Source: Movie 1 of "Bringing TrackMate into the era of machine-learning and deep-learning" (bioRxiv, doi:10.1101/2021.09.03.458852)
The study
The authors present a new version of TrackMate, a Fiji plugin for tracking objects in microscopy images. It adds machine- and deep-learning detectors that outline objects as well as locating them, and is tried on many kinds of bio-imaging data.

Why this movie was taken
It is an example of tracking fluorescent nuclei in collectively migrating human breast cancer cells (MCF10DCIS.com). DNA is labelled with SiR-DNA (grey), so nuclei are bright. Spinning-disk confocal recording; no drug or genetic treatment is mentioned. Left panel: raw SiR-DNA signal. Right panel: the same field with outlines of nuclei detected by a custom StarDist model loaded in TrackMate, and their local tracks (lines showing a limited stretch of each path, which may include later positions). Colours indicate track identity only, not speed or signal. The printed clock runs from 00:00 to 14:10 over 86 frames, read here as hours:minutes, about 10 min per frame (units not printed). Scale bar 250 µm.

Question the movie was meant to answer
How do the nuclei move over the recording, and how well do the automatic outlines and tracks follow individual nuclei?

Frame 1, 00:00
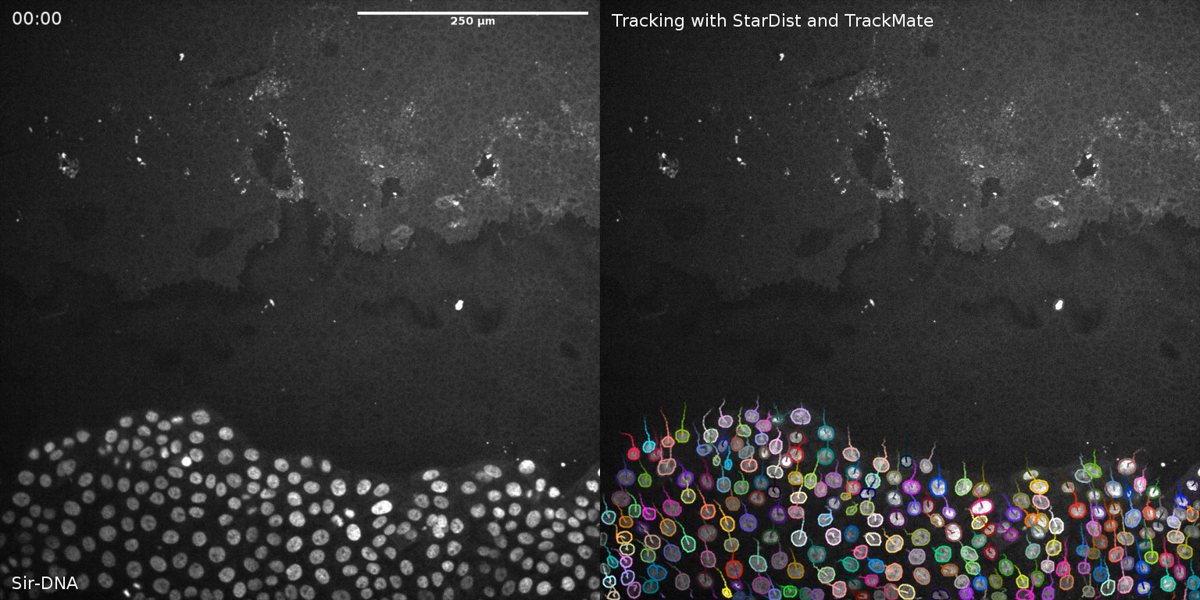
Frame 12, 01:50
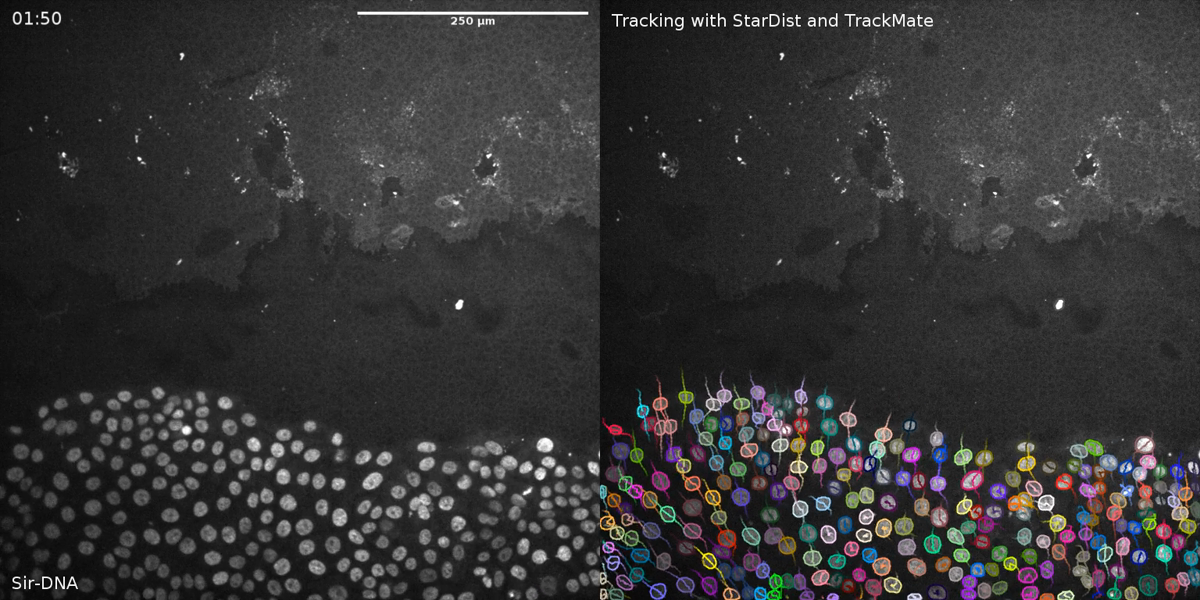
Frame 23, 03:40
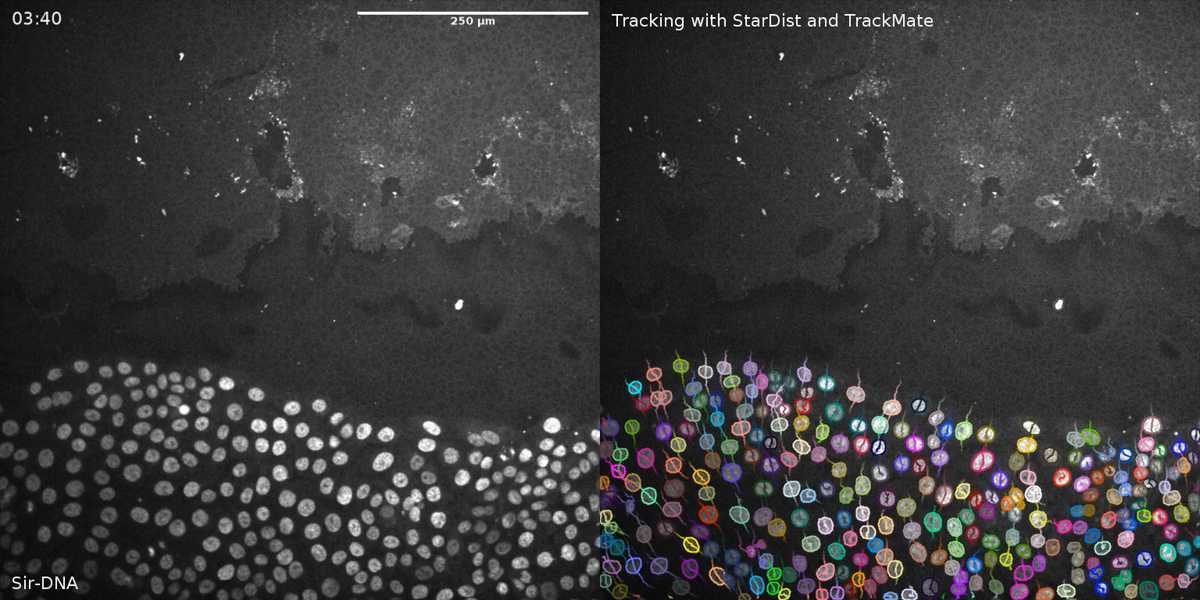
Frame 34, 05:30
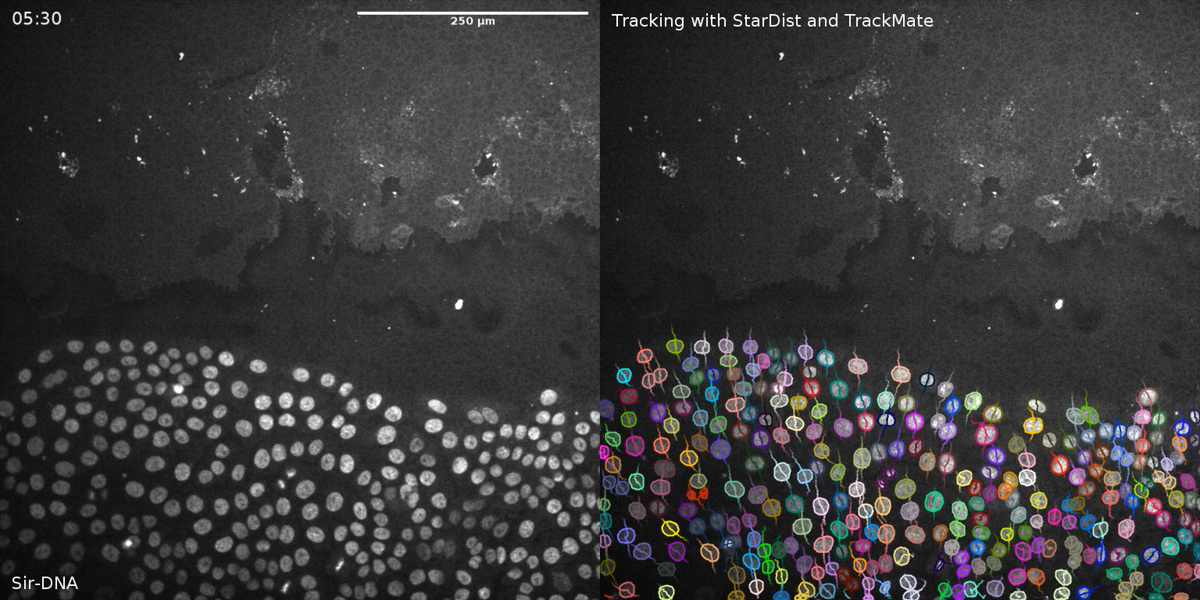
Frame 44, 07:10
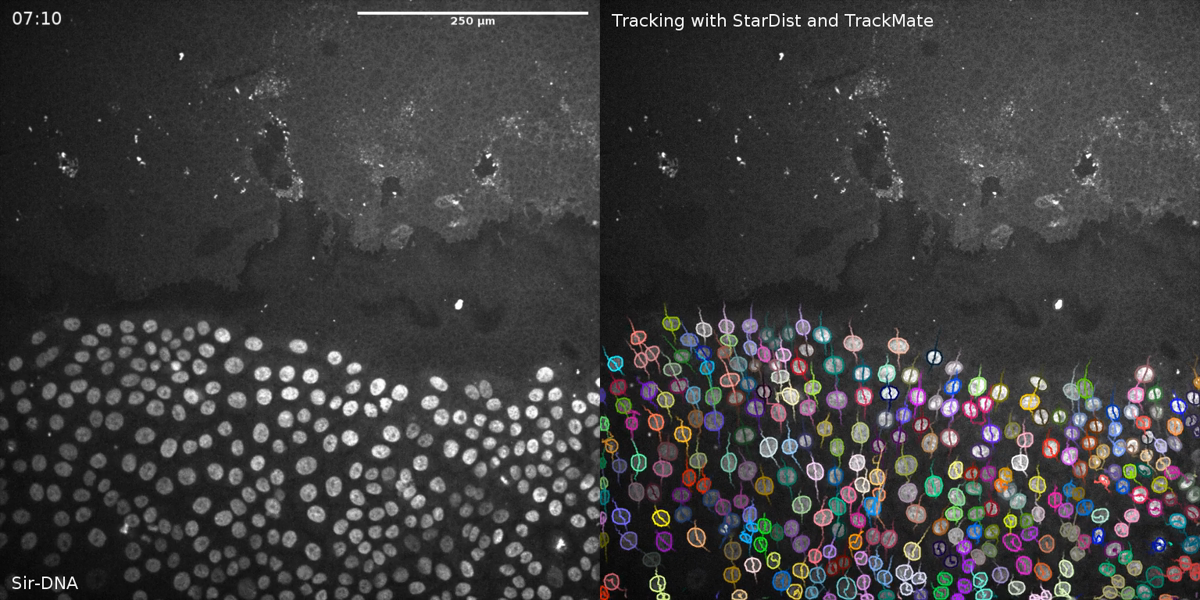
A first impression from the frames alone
Two marginal nuclei stay in contact for 14 hours, possibly one binucleate edge cell. Seen: two large, dimmer nuclei at the free edge touch or overlap in every sampled frame from 00:00 to 14:10. They advance roughly 200 µm together at the margin and neither is seen to condense, while neighbouring edge cells divide and their daughters separate within an hour or so. They were among the slowest edge nuclei early on but stay at the front. Inference: they may share one cytoplasm after failed cytokinesis, which would explain their joint motion and large nuclei. Known from other work: binucleate or enlarged cells can act as leaders in some epithelia. Two overlapping cells that simply keep their places is the main alternative, and their dimness may reflect a higher focal plane.

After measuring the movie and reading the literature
A probable two-nucleus cell at the sheet's edge
One pair of nuclei at the front of a spreading sheet of breast cancer cells stays within 17 µm for all 86 frames (14 hours), longer than any of the 31 tracked neighbour pairs followed throughout, so it is probably one cell with two nuclei, though no membrane was labelled to prove it.

The deciding test is missing: Movie 1 has no membrane label, so whether the two nuclei share a cell is inferred.

What is seen is solid. At the flatter, right-hand part of the edge, one pair of nuclei stays adjacent or overlapping in 86 of 86 frames, 10.3 to 16.6 µm apart, while moving 210 µm with the front. The overlay shows two objects in all nine frames viewed, and drift or repeated frames do not explain it.

Of tracked neighbour pairs that began equally close, 0 of 31 stayed so for the whole movie and 0 of 235 windows for 60 frames. About 6% remain together at 4 h, and the longest lasted 53 frames. The comparison is biased, because the same tracker broke up the target pair. By eye, two more persistent groups lie in the interior, so the behaviour is rare but not special to the edge.

I favour one binucleate cell, at about 75%. Aligned averages show one broad arc of faint signal ahead of both nuclei. Yet its profile dips to 0.48-0.75 of its peak near the centre, and one of 11 single front nuclei has a peak as high.

Movie 7, the same line with labelled actin, contains one similar pair inside what looks like one actin ring. The signal between its nuclei is below half of the ring in 64 of 92 frames, but higher than on the nuclei themselves, and Cellpose gives it one label clearly in only 5 of 17 frames viewed. No matched neighbour control was obtained. This makes binucleate cells likely in this line; it does not prove the case in Movie 1. Two overlapping cells remain the main rival.

The first reading weakens in parts. Nuclear size lies within the edge range. Net advance is like that of other front nuclei, so leading is unsupported. Failed cytokinesis is untested: the origin precedes the recording, and fusion is possible. The dye itself can arrest cells (PMC5962532, opening only), which may bear on the lack of division.

The preprint text, Fig. 2, Fig. S6, Methods and manual searches do not mention it; the Fig. 1 image was not opened. The nearest paper opened, PMC6110746, concerns leader selection and does not mention such cells. What remains new is one further probable example of a known cell state. In practice, nuclear tracking would count such a cell twice.

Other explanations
1. Two overlapping cells keeping their places (about 21%). For: overlap in projection, no membrane label, arc dips, a 53-frame control pair. Against: 0 of 31 full-length and 0 of 235 60-frame controls stayed as close, with the tracking bias noted.
2. Sisters still linked by a midbody (about 3%). For: similar brightness and texture. Against: no division in frames viewed and 14 h of contact. Sister separation times not measured.
3. One lobed nucleus (about 1%). Against: two outlines with a cleft around frames 31-46.
4. Tracking or display artefact: excluded by raw pixels. Brightness is not informative, as focus, dye uptake and display scaling are unknown.

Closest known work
Nearest opened: PMC6110746 (followers select leaders at epithelial wound margins; same setting of a migrating edge; no match for binucleate, multinucleate, polyploid or enlarged). Also opened: PMC9091983 (commentary on p53 in collective migration; no match for 'nucle' or 'polyploid' in the text returned, which is short).
Search openings only, not opened: PMC11090133 and PMC5125678 (binucleate hepatocytes after cytokinesis failure: same state, other tissue); PMC4910772 (nanotube-induced binucleate MDA-435 cells); PMC4505553 (binucleate fibroblasts in skin wounds); PMC5962532 (SiR-DNA causes DNA damage responses and G2 arrest, so absence of division here may partly reflect the dye).
From memory, untested: multinucleate leader cells in p53-driven MDCK fronts and zebrafish epicardium. 
Left as new: only one further probable example, in MCF10DCIS.com cells at a free edge.

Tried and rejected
First neighbour-pair count included clock digits and the printed label as 'pairs' (seen); removed in a check. One 'pair' in a check is static background. First actin comparison in Movie 7 found the target in one frame; discarded, replaced by a fitted pair without neighbour control. Leader role: no support, net advance typical; convergence of neighbours not measured. Ploidy from nuclear size: rejected, within the edge range. A small dot near the cleft is seen in many frames; micronucleus or debris cannot be told apart. Searches for binucleate or polyploid leaders gave no direct match.

